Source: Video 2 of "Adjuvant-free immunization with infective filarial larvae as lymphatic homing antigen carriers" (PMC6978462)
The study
The authors covalently attach fluorescent dyes, biotin or a foreign protein (ovalbumin) to live infective third-stage (L3) larvae of the parasitic nematode Litomosoides sigmodontis. They examine how the larvae behave after labelling, where they go after injection into mouse skin, and whether they can serve as carriers of an antigen.

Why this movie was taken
It is part of the basic characterisation of dye-labelled larvae. The larvae were labelled alive with FITC (fluorescein isothiocyanate), which binds amino groups of proteins; green is FITC fluorescence from the larva itself, not a reporter of any cell activity. Blue light that excites the dye is on constantly during filming. Single fluorescence view, one panel. The legend gives a snapshot every 0.4 s, played at 10 fps; the clock printed at top left runs from 4:25:24 to 4:25:53 PM, about 29 s. No scale bar is given, and the legend does not state the microscope or the medium.

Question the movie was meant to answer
How do FITC-labelled larvae behave during continuous exposure to the blue excitation light?

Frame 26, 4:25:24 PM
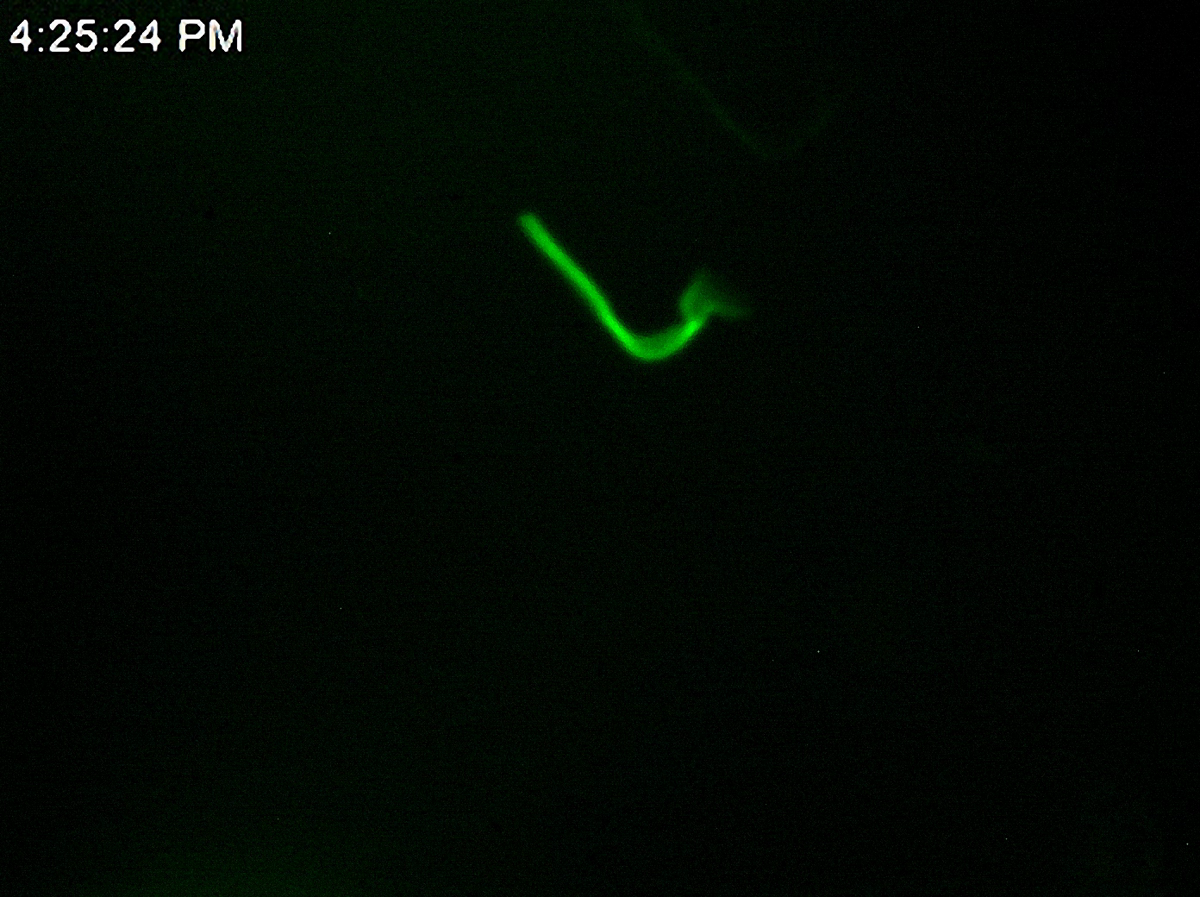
The system is a live infective L3 of *Litomosoides sigmodontis*, a slender worm wrapped in a collagen-rich cuticle. FITC binds amines on proteins it can reach. The authors' supplement lists it among small hydrophobic dyes that stain the intestine and internal structures too, so the signal probably comes from cuticle and deeper tissue; it shows posture, not nerve or muscle activity. Nematodes have only longitudinal body-wall muscle. Motor neurons contract one side while the opposite side relaxes, and the pressurised body cavity and elastic cuticle turn that shortening into a bend. In the host, such larvae burrow through dermis and break into lymphatics [PMC6603047].

The experiment asks whether labelled larvae keep this motor pattern under constant blue light. The light could act as a stimulus, since *C. elegans* senses and avoids blue light [PMC13419714], or do damage, because excited FITC can generate reactive oxygen species, possibly inside the worm as well as at its surface.

The larva is alive and probably thrashing. It holds a deep bend near mid-body; one half is straight and sharp, while the other end smears into a forked fan, as if it swept between positions during the exposure. Head and tail cannot be told apart. This is not fresh exposure: the file opens with an earlier stretch (4:24:54–4:25:15) in which a larva, probably this one, coiled vigorously and then quietened. The faint V nearby repeats this posture and is probably its reflection, not a second larva. One frame cannot show any effect of light.

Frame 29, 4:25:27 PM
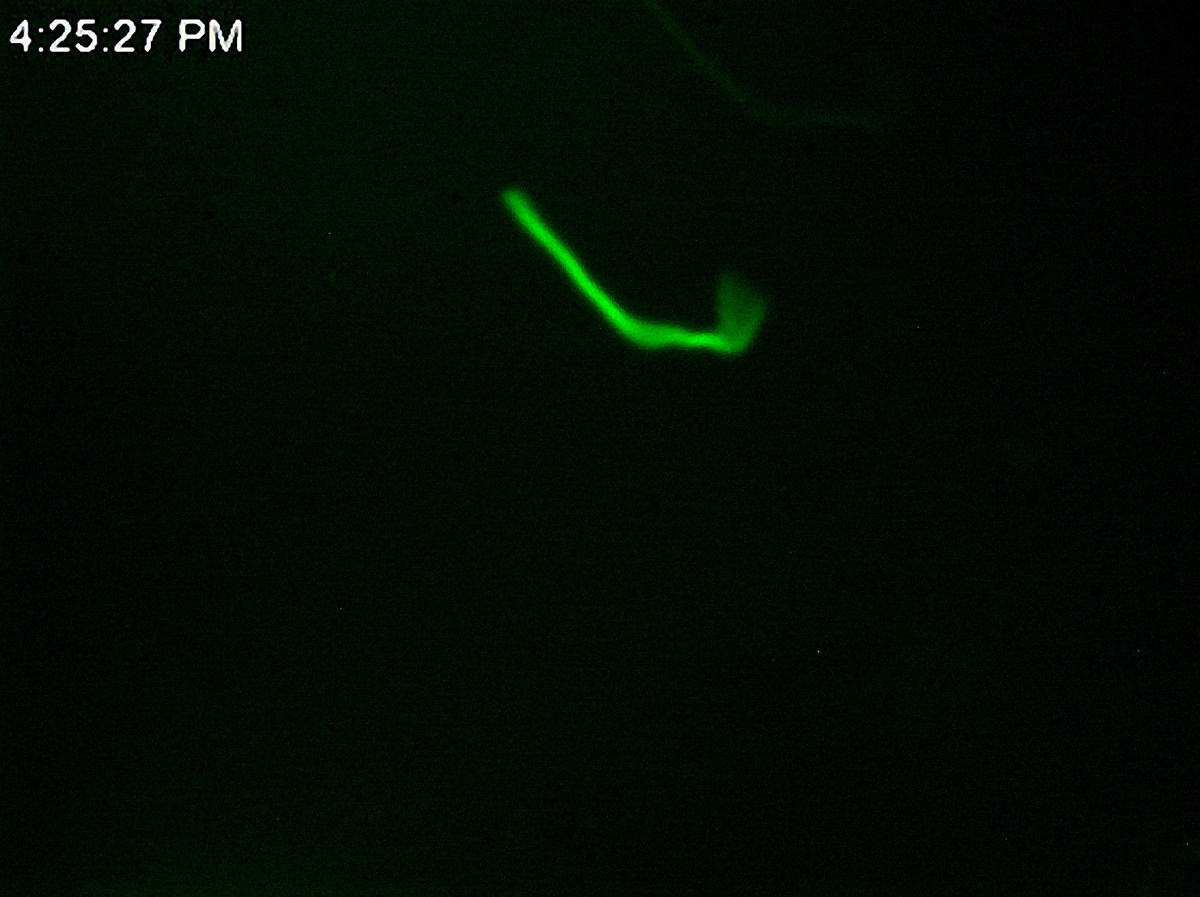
The larva is actively bending, with its neuromuscular system intact after FITC labelling. Over about 3 s its mid-body bend tightens into a hook and then opens wide. Near the mobile tip the body curves the opposite way when hooked, so muscles on opposite sides must be shortening at different points along its length, as in an undulatory wave. Within a single exposure that end still smears into a fan, so it swings faster than these frames can resolve, and beat rate and wave direction cannot be read.

The other half stays nearly straight and mostly tilts, perhaps as a passive counterweight or because its muscles are less active. The larva barely changes place, probably because it has little to push against. Blue light has not stopped it, but without a dark baseline we cannot say whether light drives the movement.

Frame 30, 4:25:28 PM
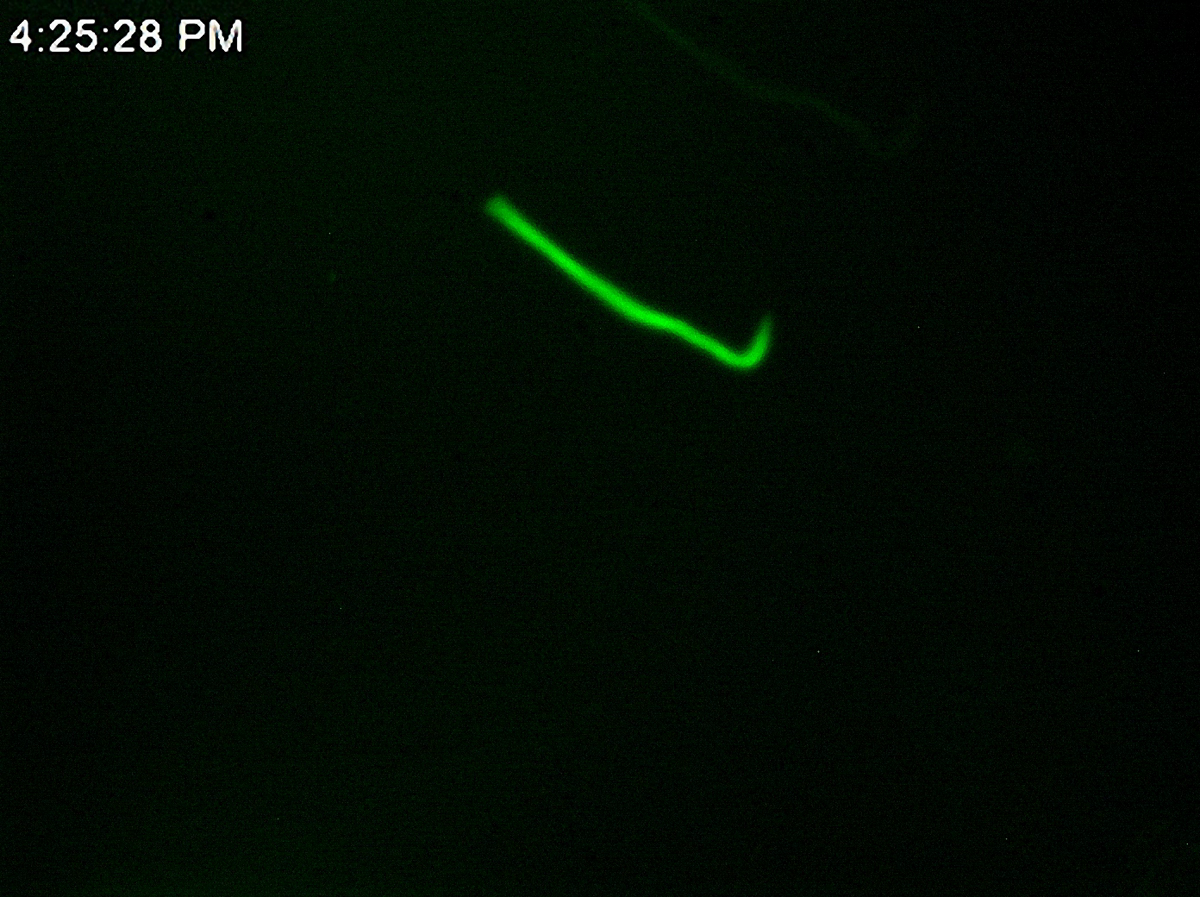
The larva relaxes its middle while keeping one end flexed, so its body-wall muscle is controlled region by region rather than contracting as a single unit. Within about a second the mid-body bend opens almost straight, leaving a shallow S-shaped kink, while the mobile end stays folded in a tight hook. Muscle on the inner side of the mid-body bend has probably lengthened again, helped by opposing muscle and the springy, pressurised cuticle. On the inner side of the hook, muscle probably remains shortened.

The alternating curvature fits a travelling undulation, but one step cannot separate a wave moving along the body from local relaxation. The tip is now sharp instead of fanned out, so it was nearly still during this exposure. That could be a turning point in the stroke or a brief hold, and does not show that blue light is slowing it.

The stiff half tilts again as the middle opens, consistent with passive recoil, though active muscle there cannot be excluded.

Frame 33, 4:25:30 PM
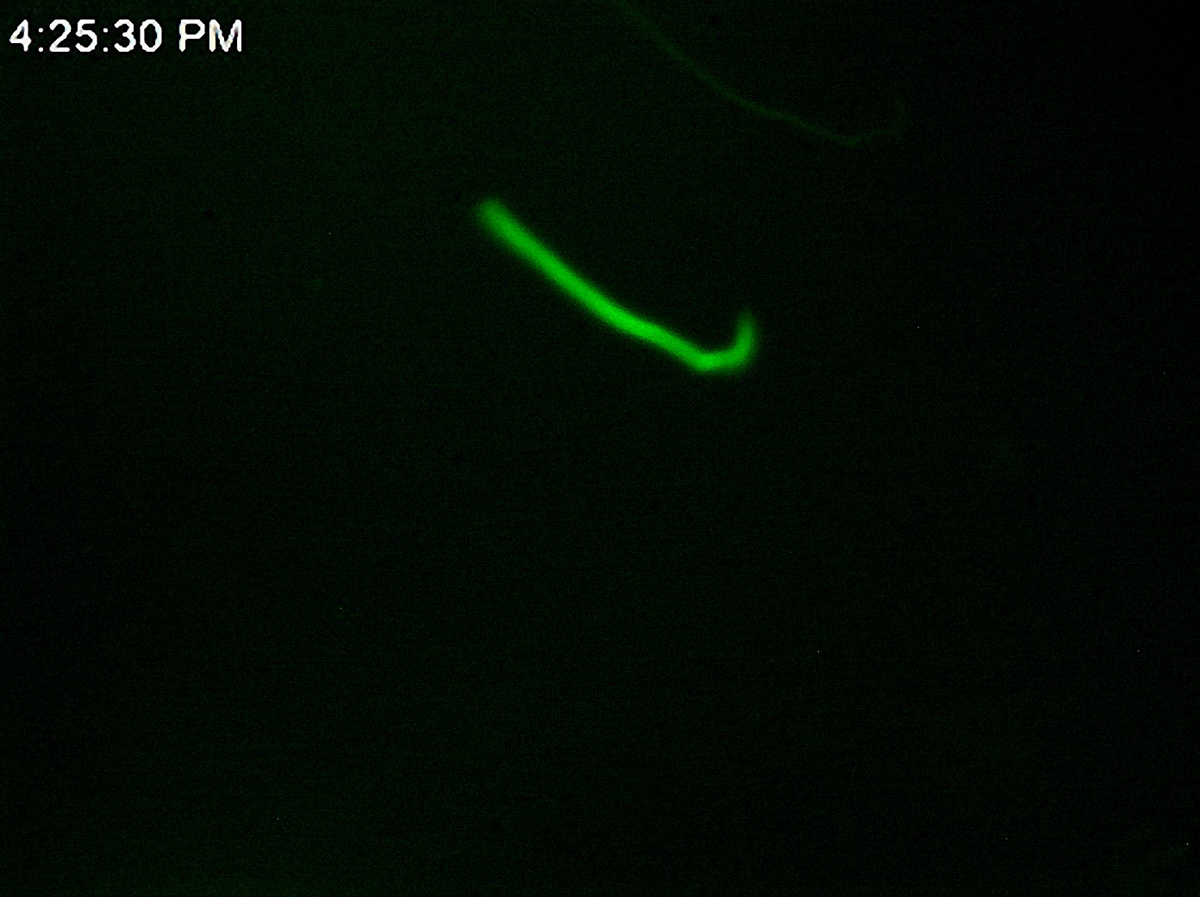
The larva keeps its mobile end flexed to the same side while the bend spreads inward along the body, so a longer stretch of muscle on the inner side is probably now shortened. Over about 2 s the hook first looks shorter, perhaps because the tip tilted out of the focal plane. It then lengthens and broadens into two corners, the inner one lying farther from the tip than the original bend. Mid-body straightens, then regains a slight curve.

This inward shift gives modest support to a bending wave starting at the mobile end. In other nematodes, forward swimming sends waves from head to tail, so this end may be the head, but backward movement would reverse that reading. Several bends could also pass unseen between samples.

The stiff half changes little, and the larva barely travels. Its sudden dimming and widening reflect defocus, not dye loss or swelling, so they give no evidence of light damage.

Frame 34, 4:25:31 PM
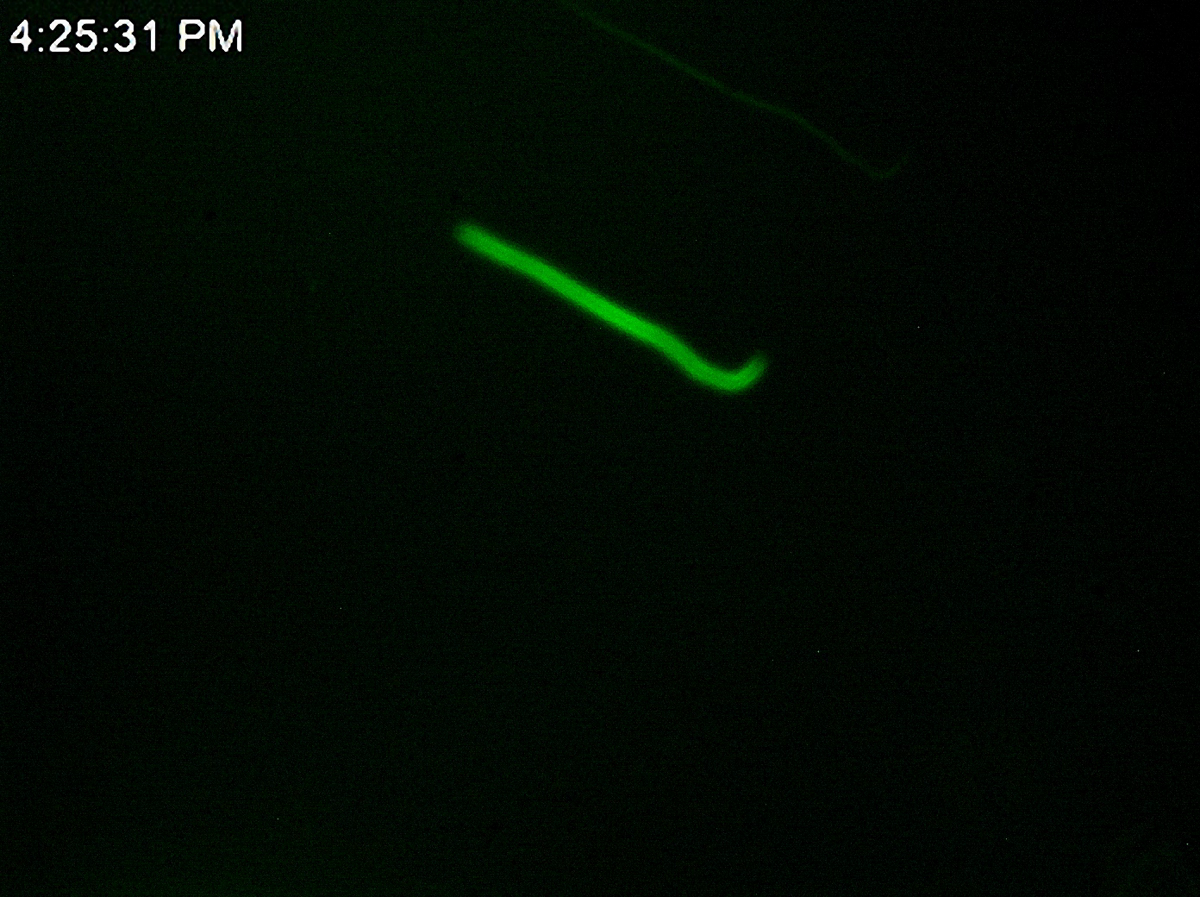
The larva is now partly unbending: muscle on the inner side of the hook has probably lengthened as the opposing side and elastic cuticle pull the body straighter. Within about a second the two-cornered hook opens into one shallow, rounded curve, and the slight mid-body bend flattens out. Just inward of the hook, a small bend the opposite way becomes clearer, so muscle there is probably still active rather than the whole worm going slack.

The bend does not carry on toward mid-body. Its peak lies nearer the mobile tip than the inner corner did, which weakens the earlier suggestion of an inward-travelling wave and of this end being the head; flexing and releasing in place fits as well, though unseen strokes remain possible.

As the tip swings outward, the stiff half turns the opposite way, supporting passive recoil. About 7 s into this stretch, the larva still moves under blue light, and one shallower bend does not show weakening.

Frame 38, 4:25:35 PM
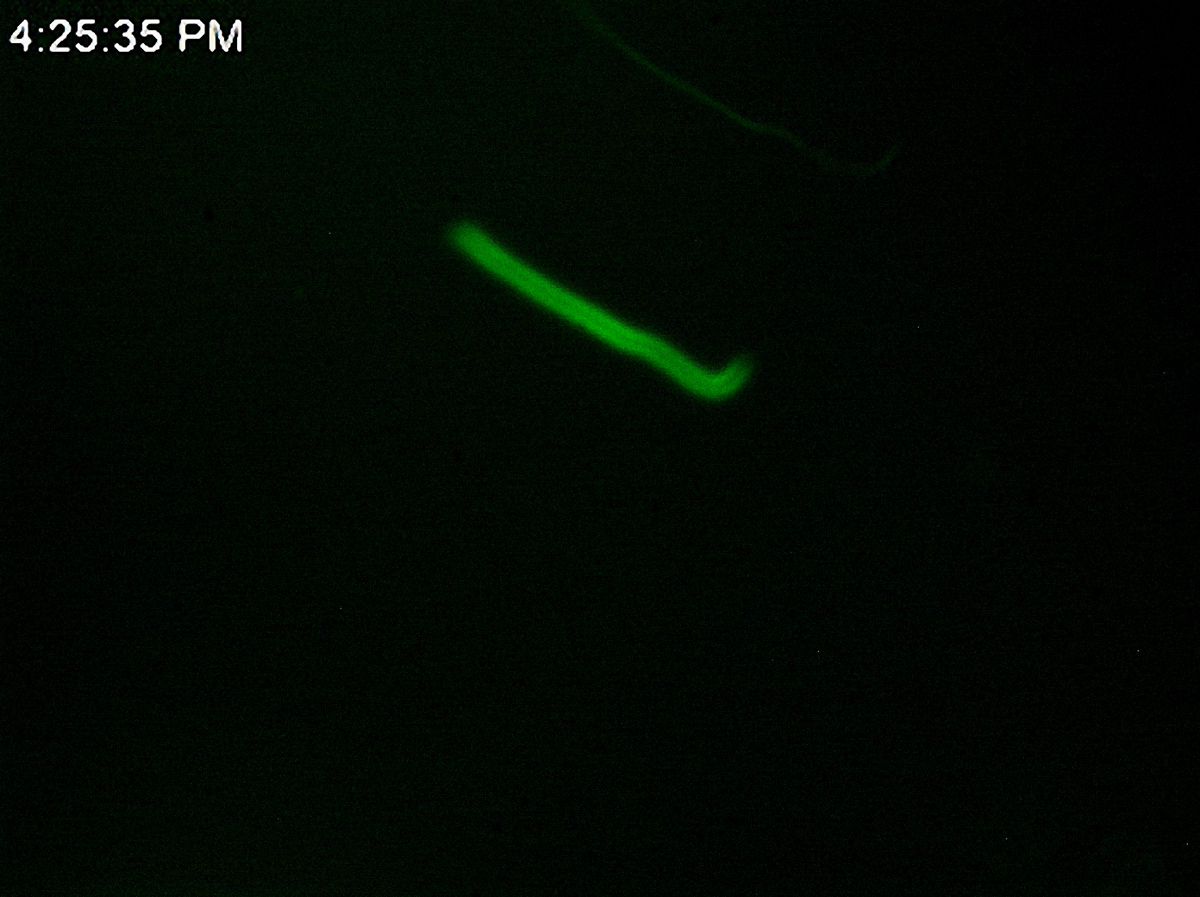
The larva has quietened: its body-wall muscles are now making small adjustments around one held posture instead of large bends. For about 4 s the mobile end stays hooked to the same side, opening slightly and then tightening again, while the stiff half barely swings. The hook is probably kept by sustained muscle shortening on its inner side. Passive set in the cuticle could contribute, but the re-tightening suggests active muscle.

The small opposite bend stays about two-thirds of the way along the body toward the hook, while a weak bend to the hook's side appears just inward of it. Neighbouring regions are therefore still controlled separately, but no bend travels.

The body now shifts only 1–3% of its length between snapshots, compared with up to about 8% during the sweeping strokes at the start: a sustained drop in movement under blue light. It could be a light response, early photodamage to muscle or nerves, or an ordinary pause. Strokes between snapshots, about 0.9 s apart, could also be missed. The final dimming comes with a wider, softer outline and almost unchanged total fluorescence, so defocus explains it better than bleaching.

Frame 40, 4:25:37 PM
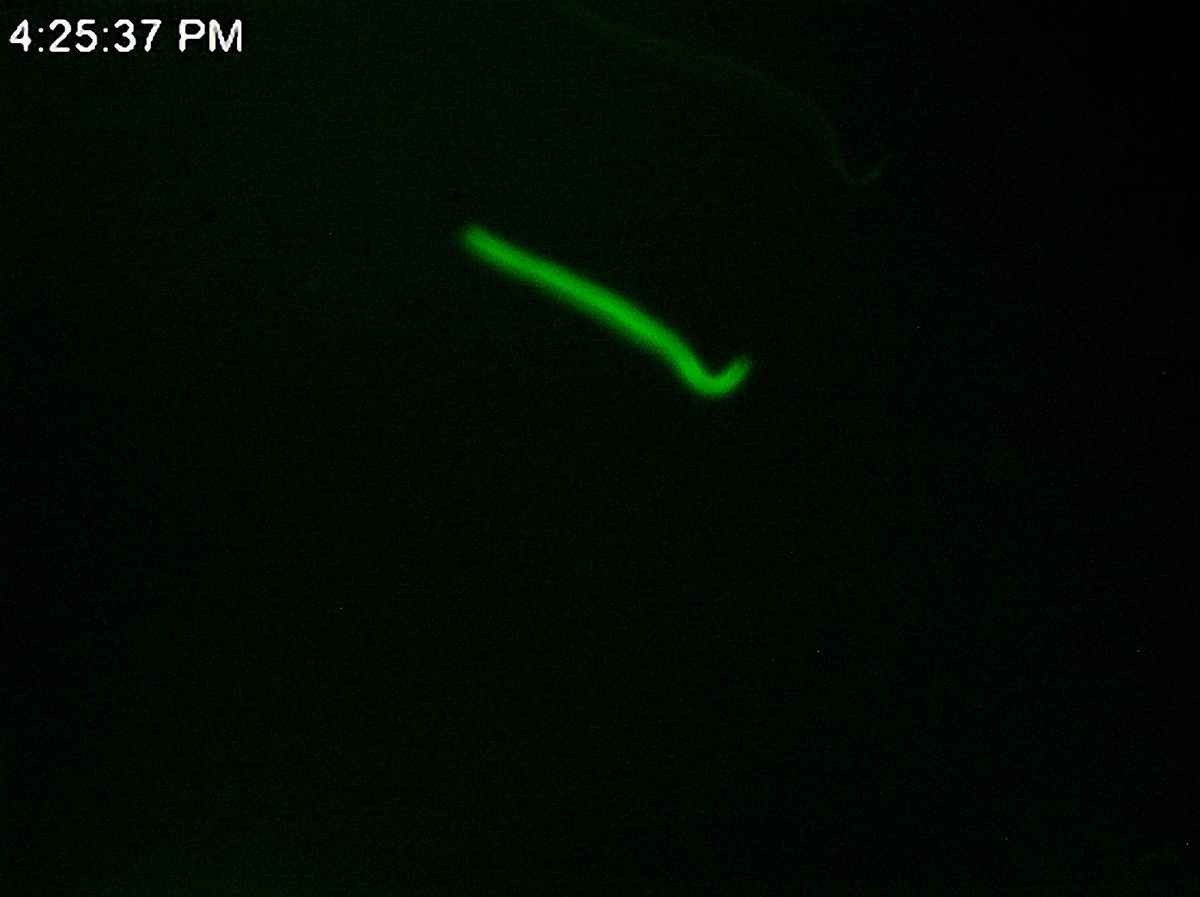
The larva is flexing again, modestly, into a clearer S, so its muscles are still able to shorten on opposite sides of neighbouring body regions. Over about 2 s the hook at the mobile end deepens slightly without changing side, while the small opposite bend just inward of it grows into a distinct shoulder. Muscle on the outer side of that shoulder has probably shortened as the facing muscle relaxed. The stiff half tilts a few degrees as this happens, again consistent with passive recoil.

The opposite bend now peaks slightly closer to the hook than before, the reverse of an inward-travelling wave. Local changes in curvature fit better, though strokes could still be missed between snapshots.

About 13 s into this stretch, the larva moves less widely than at the start but is not paralysed. Its outline begins to sharpen and brighten again, supporting defocus over bleaching as the cause of the earlier dimming.

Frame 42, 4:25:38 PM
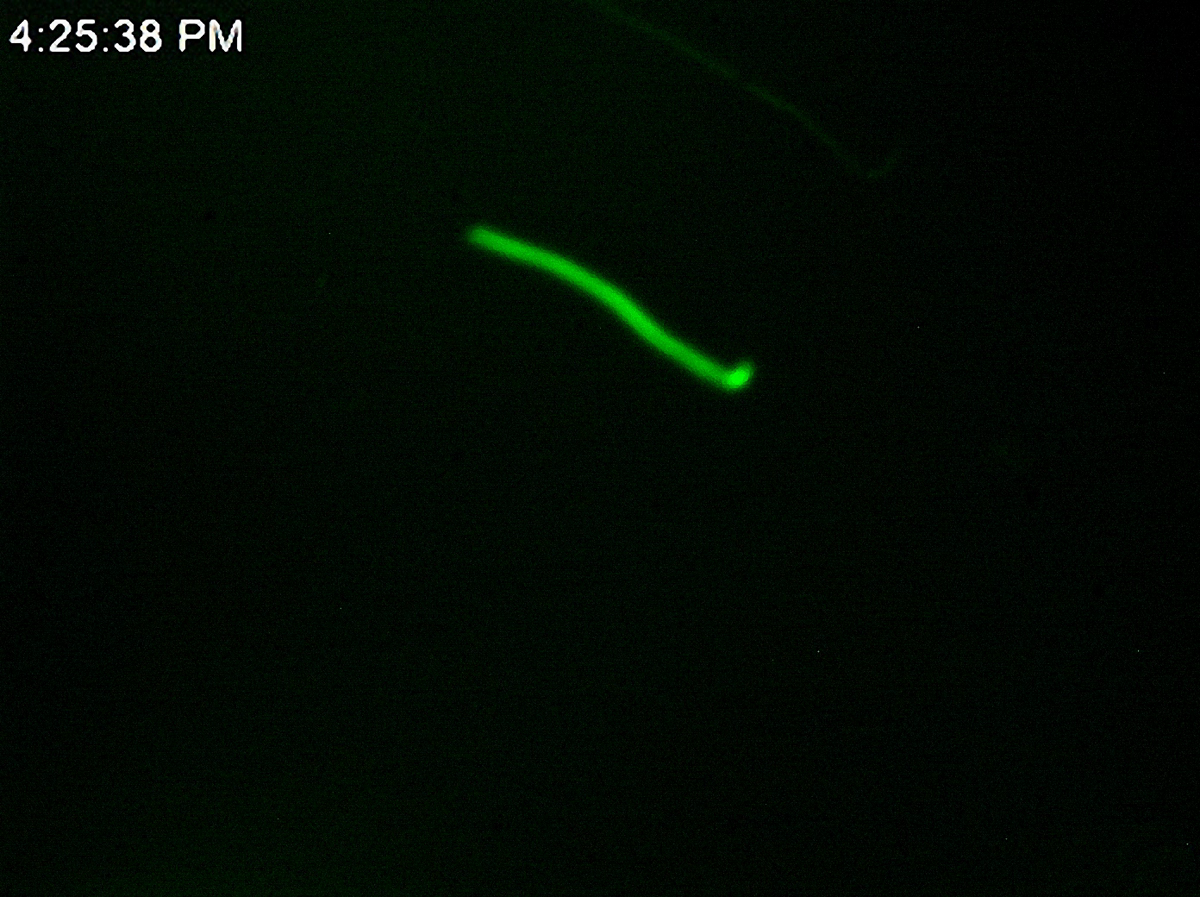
The larva is redistributing its bends: muscle tension eases near the hook as it builds at mid-body. Within about a second the shoulder just inside the hook weakens where it was, while a faint bend to the same side, already present at mid-body, deepens. In the intermediate posture both are present together, about a fifth of the body length apart. This looks more like one region relaxing as another shortens than like a single bend sliding along the body, so it is only weak evidence for a wave starting at the mobile end; a faster wave between snapshots remains possible, and head and tail are still unidentified.

Where the shoulder was, a weak curve to the hook's side now appears, perhaps part of the hook's bend spreading inward and flattening. The stiff half also arcs gently near mid-body, so it is not just a passive counterweight.

The hook shrinks to a short, bright tip, probably because the end turned along the line of sight and its fluorescence overlaps; some of the apparent change in bending may be rotation too. About 14 s into this stretch, controlled regional bending persists under blue light, arguing against complete paralysis so far, but not against slower or weaker movement.

